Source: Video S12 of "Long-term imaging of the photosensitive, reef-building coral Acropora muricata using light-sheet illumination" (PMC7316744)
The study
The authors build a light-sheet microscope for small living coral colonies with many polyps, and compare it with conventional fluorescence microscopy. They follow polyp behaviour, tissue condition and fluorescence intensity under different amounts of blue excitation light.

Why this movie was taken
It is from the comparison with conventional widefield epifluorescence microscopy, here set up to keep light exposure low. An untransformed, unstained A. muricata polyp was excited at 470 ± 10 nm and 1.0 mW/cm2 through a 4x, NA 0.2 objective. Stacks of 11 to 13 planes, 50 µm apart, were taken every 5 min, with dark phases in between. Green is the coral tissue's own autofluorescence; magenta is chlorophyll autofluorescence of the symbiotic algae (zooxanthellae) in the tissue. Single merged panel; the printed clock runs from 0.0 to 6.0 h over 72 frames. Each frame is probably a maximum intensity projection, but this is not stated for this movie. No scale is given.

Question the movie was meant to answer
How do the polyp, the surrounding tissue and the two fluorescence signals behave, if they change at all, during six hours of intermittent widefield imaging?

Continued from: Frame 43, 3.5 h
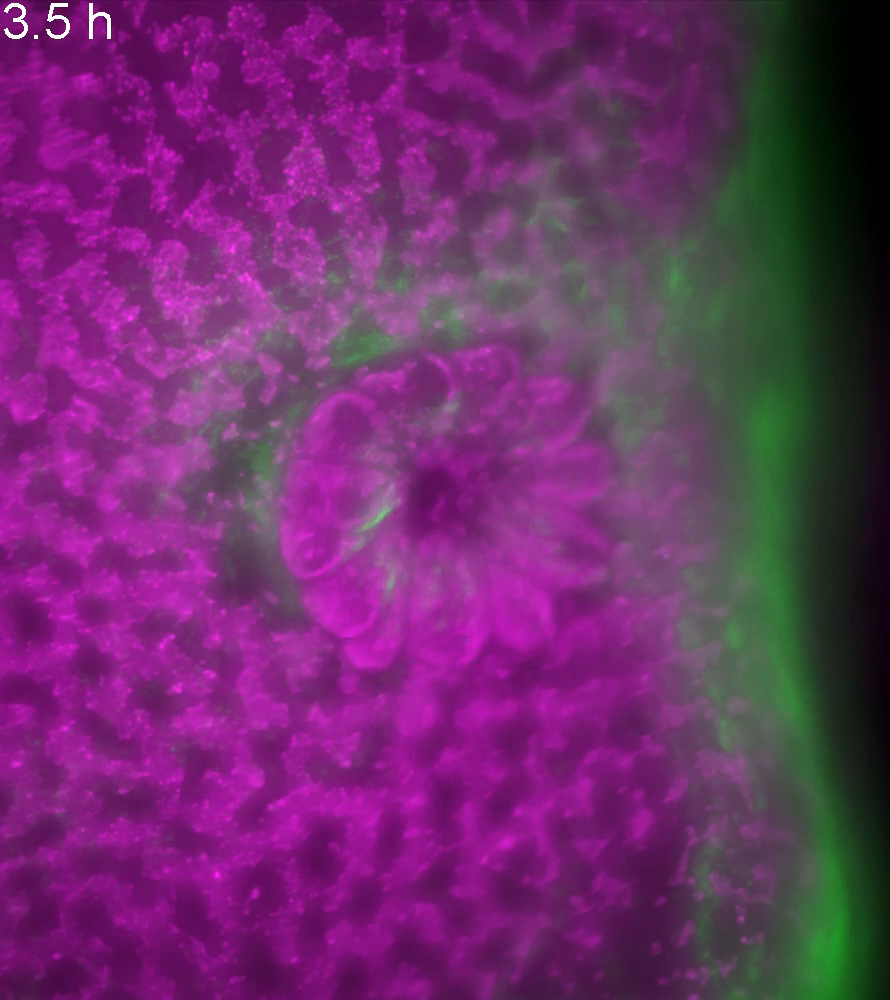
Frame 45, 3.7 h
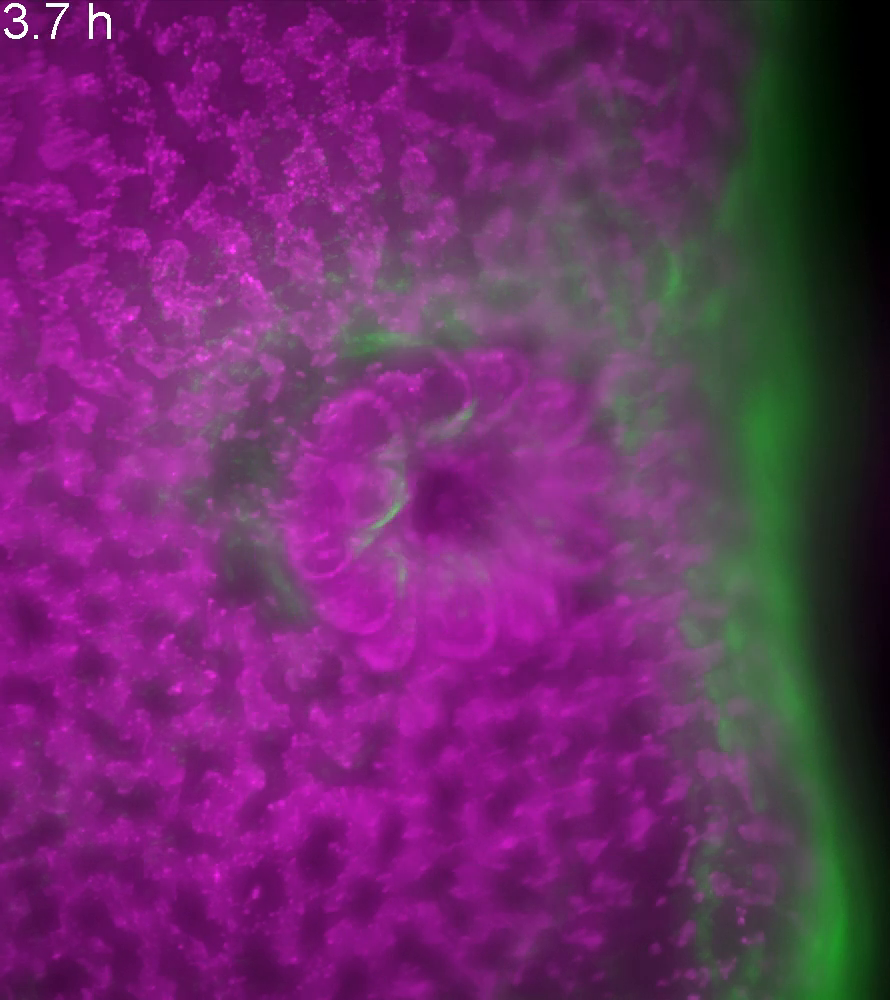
The polyp makes another small posture change without retracting. At 3.6 h the side away from the colony edge drew inward, bunching its tentacles into crisp, notched lobes and widening the dark gap beside the crown. Body-wall muscles shortening there would explain this. By 3.7 h these tentacles had softened and spread again, but the gap remained, and the mouth region and rim-side tentacles had shifted slightly toward the colony edge. The polyp is probably leaning that way, which could also explain why the colony-edge tentacles lost their outlines as they moved out of focus.

A host-fluorescent streak sharpened beneath one rim-side tentacle, probably existing oral tissue turned into view. The neighbouring rim patch broadened at 3.6 h, then flattened although the crown was not clearly pressing on it, so stretching or focus must contribute besides covering.

The algal strands of the upper colony-edge coenosarc have become hazy again, while the host-fluorescent streak beside them persists, so the strands' clarity probably depended on focus. Elsewhere the algal mesh is unchanged.

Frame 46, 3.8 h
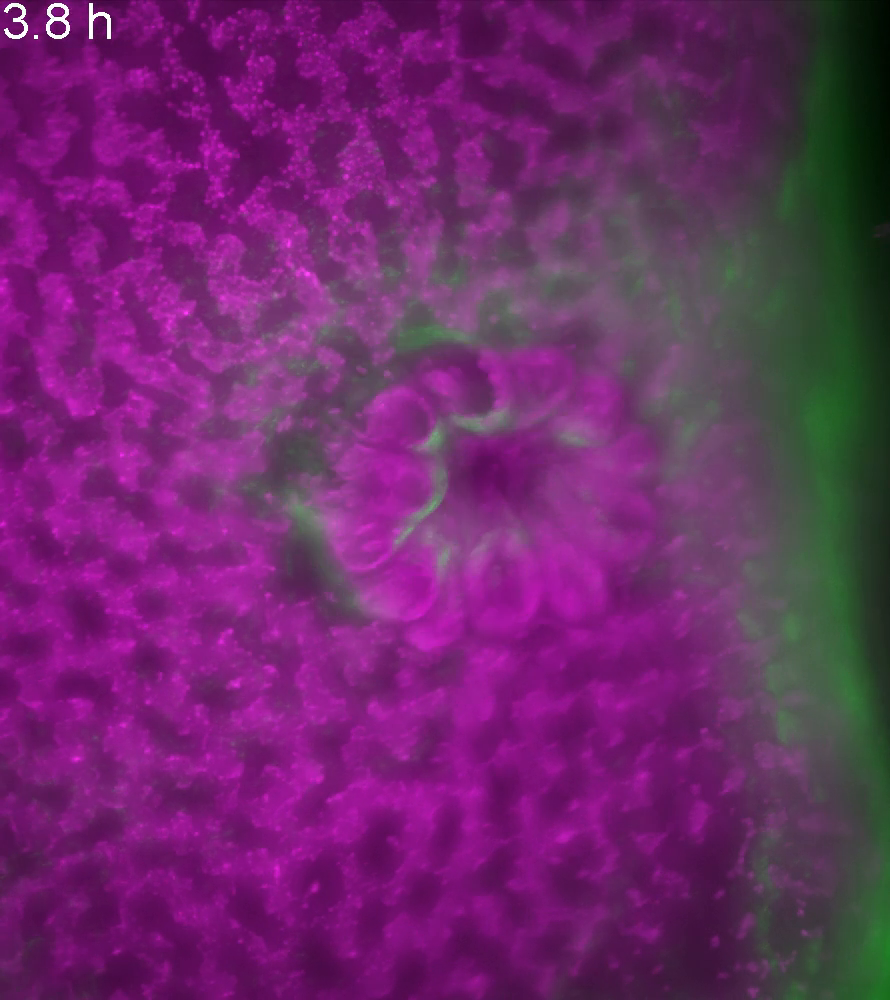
The whole colony has shifted as a rigid piece, and within it the polyp has drawn its tentacles into more compact lobes. The polyp, rim patch, coenosarc mesh and colony edge all moved in the same direction by a similar amount. A coral skeleton cannot creep this way, so the sample or stage probably slipped, perhaps with a slight tilt. Unlike the earlier leaning, this displacement is not polyp behaviour.

Beyond that shift, the tentacles have become distinct, rounded lobes around a broader dark mouth region, and the colony-edge tentacles have regained outlines lost at 3.7 h. Host-fluorescent bands now line the inner ends of several tentacles, much as at 0.3 h. Mild muscle shortening that turns existing pigmented oral tissue into view would explain this, although tilt or refocusing could contribute. The dark gap beside the crown persists.

Host fluorescence along the colony edge looks dimmer and more diffuse, but the slip makes this poor evidence of pigment loss. The algal mesh remains intact, and the polyp has not fully retracted.

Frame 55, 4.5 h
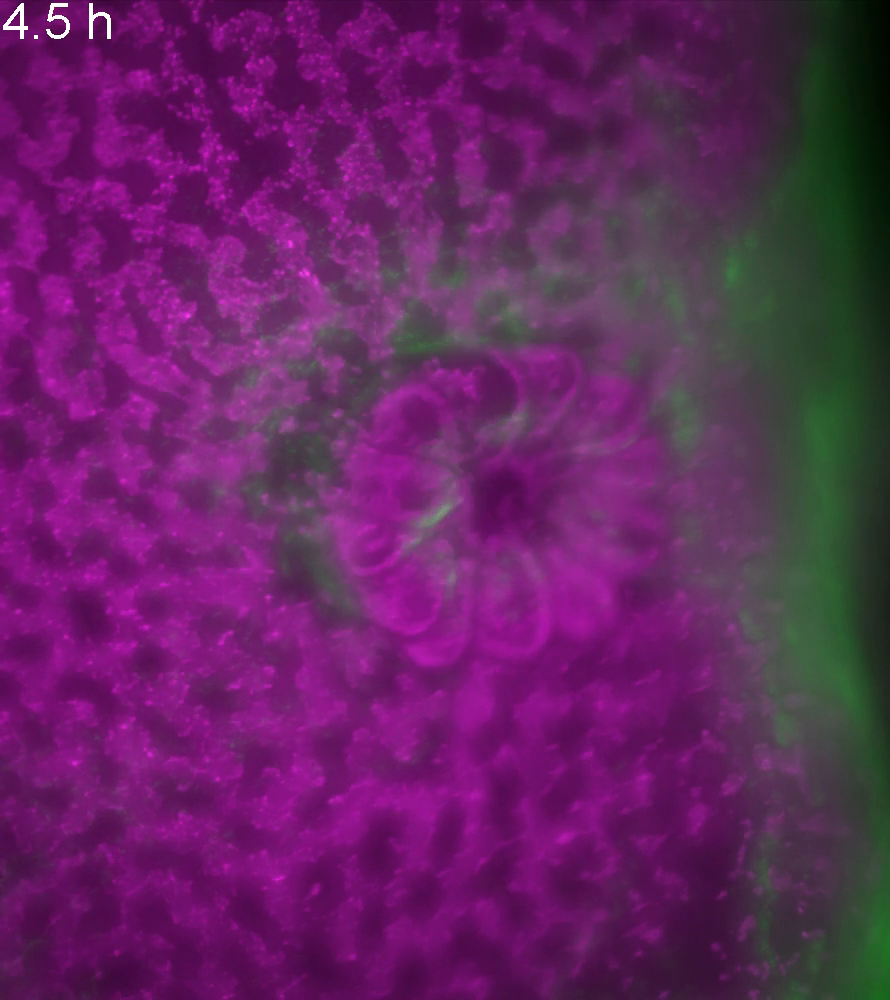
The polyp contracts once more and then re-expands, ending more open than at 3.8 h. It had loosened early in 3.9 h, but about five minutes later the whole crown had narrowed by roughly a sixth, and by 4.0 h the tentacles away from the colony edge were small, rounded lobes around a wider central space. The crown refilled more gradually, apart from a brief bunching of the rim-side tentacles at 4.3 h, and by 4.5 h its free-side tentacles were long petals around a compact dark mouth region. Muscles briefly shortening against the water-filled gut, then relaxing as pressure refills the tentacles, would explain this.

The host-fluorescent bars beside the mouth region are sharpest at 4.0 h and soften with re-expansion. This reversible coupling to posture strengthens the view that existing pigment is turned into view. Clearer chlorophyll-rich borders around dim interiors, with algal clumps in one rim-side tentacle, again fit stretched, hollow tentacles.

Coenosarc landmarks stay put, so the slip did not continue. The algal mesh keeps its pattern, but both signals resume dimming evenly across it, chlorophyll by about a tenth and host pigment by slightly more, as further bleaching or chlorophyll quenching could do. Repeated re-expansion argues against lasting light-induced retraction.

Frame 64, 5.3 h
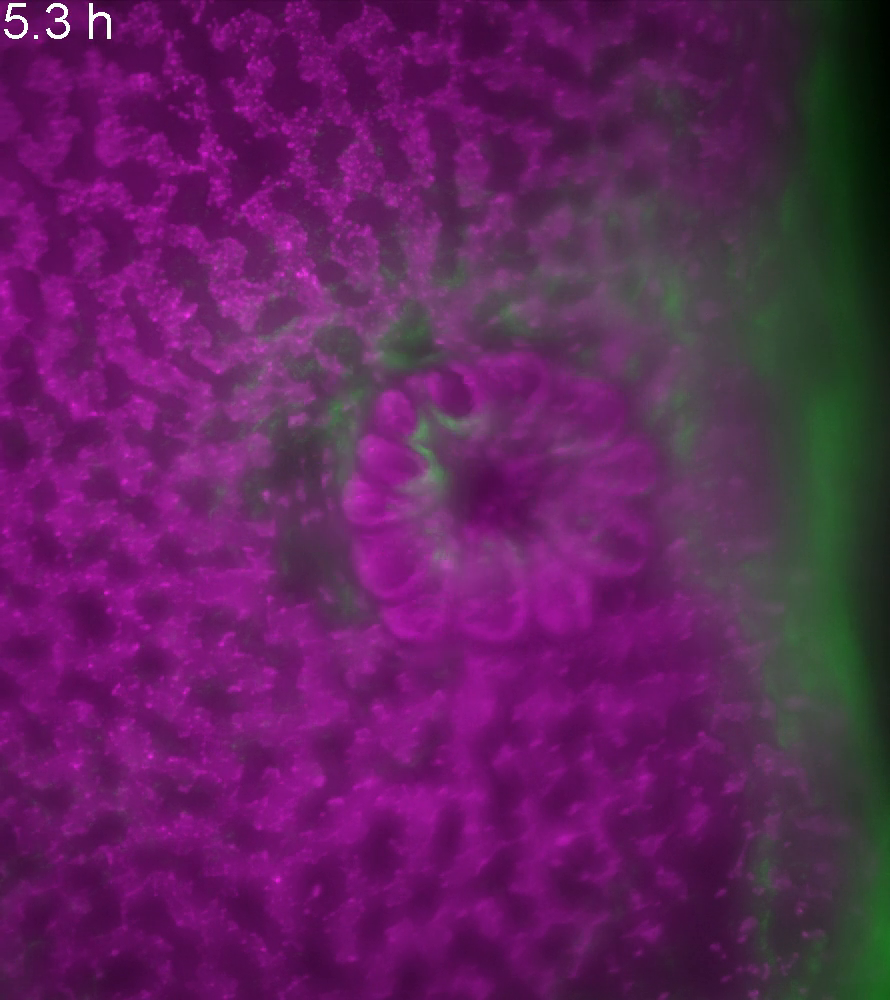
The polyp makes two strong contractions, with re-expansion between, and ends in a compact posture without retracting fully. It stayed open until 4.8 h apart from slight bunching at 4.6 h. Within about five minutes the side away from the colony edge then drew inward and bunched its tentacles, but it had refilled by 5.0 h. After a milder drawing-in at 5.1 h, that side contracted again at 5.3 h, more tightly, into short, rounded lobes. Fast shortening by longitudinal muscles would explain this, with water pressure restoring the tentacles as the muscles relax.

The pull is lopsided: the colony-edge side changes much less, so these muscles probably contract locally. Host-fluorescent bands now scallop the inner ends of the bunched tentacles, again as existing tissue is folded into view. The algal clumps in one rim-side tentacle become hard to distinguish in both contractions but reappear at 5.0 h, so they are not algae being lost. Chlorophyll-bearing flecks in the gap beside the crown, already visible while the polyp was open, shift into nearly the same arrangement in both strong contractions and back between them, so they are probably in thin tissue that the polyp tugs as it withdraws.

The coenosarc mesh holds steady, and both signals change little. Whether light or spontaneous activity triggers the contractions cannot be told here.

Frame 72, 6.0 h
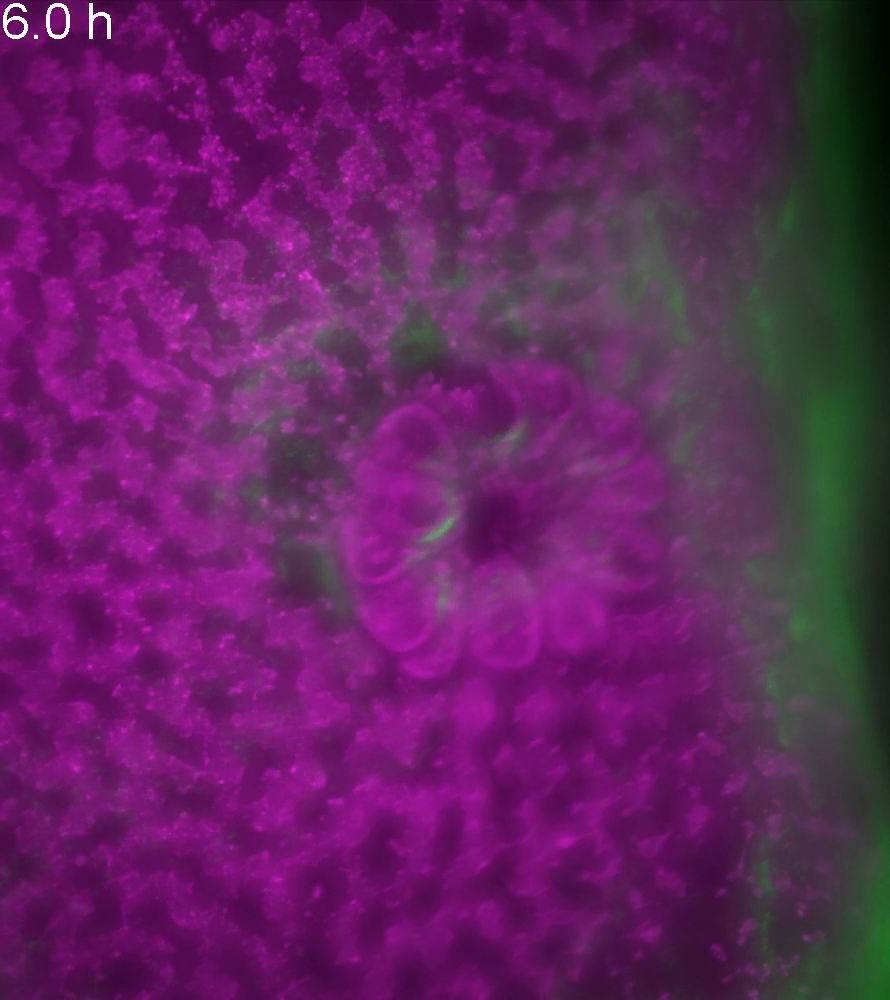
The polyp refills the contracted tentacles and finishes the six hours open. By 5.4 h the short, bunched lobes facing away from the colony edge had become plump, overlapping petals reaching in toward the mouth region, as expected when muscles relax and gut water reinflates the tentacles. A milder drawing-in at 5.7 h reversed by 6.0 h, when the crown and its dark centre sat further from the pigmented rim, probably because the polyp leaned.

The scalloped host-fluorescent bands unfolded into an oblique bar beside the mouth region, again coupling this signal to posture. Algal clumps reappeared in the rim-side tentacle on refilling. The chlorophyll-bearing flecks beside the crown stay visible and settle back from the arrangement they took during contraction, as expected of thin tissue released from the polyp's pull.

Both signals are nearly steady over this last stretch, but over six hours the coenosarc has lost about 60% of its host fluorescence and 30% of its chlorophyll signal, in the movie's displayed values. The algal mesh remains continuous without tearing, so this is dimming of the pigments rather than visible expulsion of algae. The dose was therefore compatible with repeated expansion but did not leave fluorescence unchanged, and without an unexposed control the contractions cannot be called spontaneous.

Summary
The polyp is a water-filled muscular sac: seawater pressure extends its hollow tentacles and muscle shortens them. Algae in its gastrodermis make the tentacles visible through chlorophyll. Contracted at 0.0 h, the polyp had separated its lobes into about a dozen short tentacles by 0.4 h. It then swelled and lengthened them until about 1.3 h and held a partly extended posture near 2.0 h, when the crown was roughly one and a half to one and three-quarter times its starting width.

From 2.2 h the polyp made repeated small, often one-sided contractions, with stronger bunching at 3.9–4.0, about 4.9 and 5.3 h. Each reversed, and it finished at 6.0 h open and about as wide as at 2.8 h. The shift of the whole colony at 3.8 h was probably sample or stage movement. The host-fluorescent bands beside the mouth region folded and unfolded with posture. The coenosarc kept its algal mesh, but both signals dimmed, the host pigment much more than chlorophyll.

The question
The movie answers most of this. The polyp opens (0.0, 0.4, 2.8 h) and contracts reversibly, without lasting retraction (5.3, 6.0 h), and the tissue shows no visible tearing or patchy loss of algae. Fluorescence does change. Host signal in still coenosarc and along the colony edge falls to about half by 1.3 h, levels off, then dims again after 3.3 h to about 40% of its start. Chlorophyll falls by about a quarter by 1.3 h, partly recovers and ends near 70%.

The host loss is early, occurs in all regions and does not follow posture, so photobleaching or photoswitching of the pigment is the likeliest cause. Chlorophyll's partial recovery suggests quenching or focus as well as bleaching. A brief joint rise at 3.2–3.3 h was probably a focus change. These are displayed values from one polyp. In the paper's light-sheet movie at low irradiance, coenosarc host signal fell only by about a quarter to a third over six hours and chlorophyll did not fall overall, though display settings may differ. In its white-light movie an opening polyp also closed slightly and reopened between time points, so brief contractions are not peculiar to blue exposure. No unexposed polyp can be compared here.

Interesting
1. The side of the polyp away from the colony edge contracts most, except at 3.9 h when the whole crown narrowed, so its muscles may be controlled locally as well as together. I am fairly confident of the asymmetry, less so of its cause. Image other polyps, rotate the colony and compare red-light observation with blue exposure.

2. Host pigment appears as bands on the inner ends of the tentacles, and the paper's light-sheet movies also show it lining tentacle margins. It could shield oral tissue or lure prey, as plankton in other work preferentially swam toward green fluorescence (PMC9163160). I am moderately sure of the location and unsure of the function. Sectioning with spectral confocal imaging would place the pigment in ectoderm or gastrodermis; shading or pigment knockdown could test its role.

3. The algal mesh sharpens above the polyp and blurs below it between 0.0 and 0.4 h, as the polyp opens. Coenosarc canals could be redistributing water, but my confidence is low because tilt or focus could do the same. Light-sheet or optical coherence tomography of tissue thickness, with tracer particles in the canals, would distinguish these.

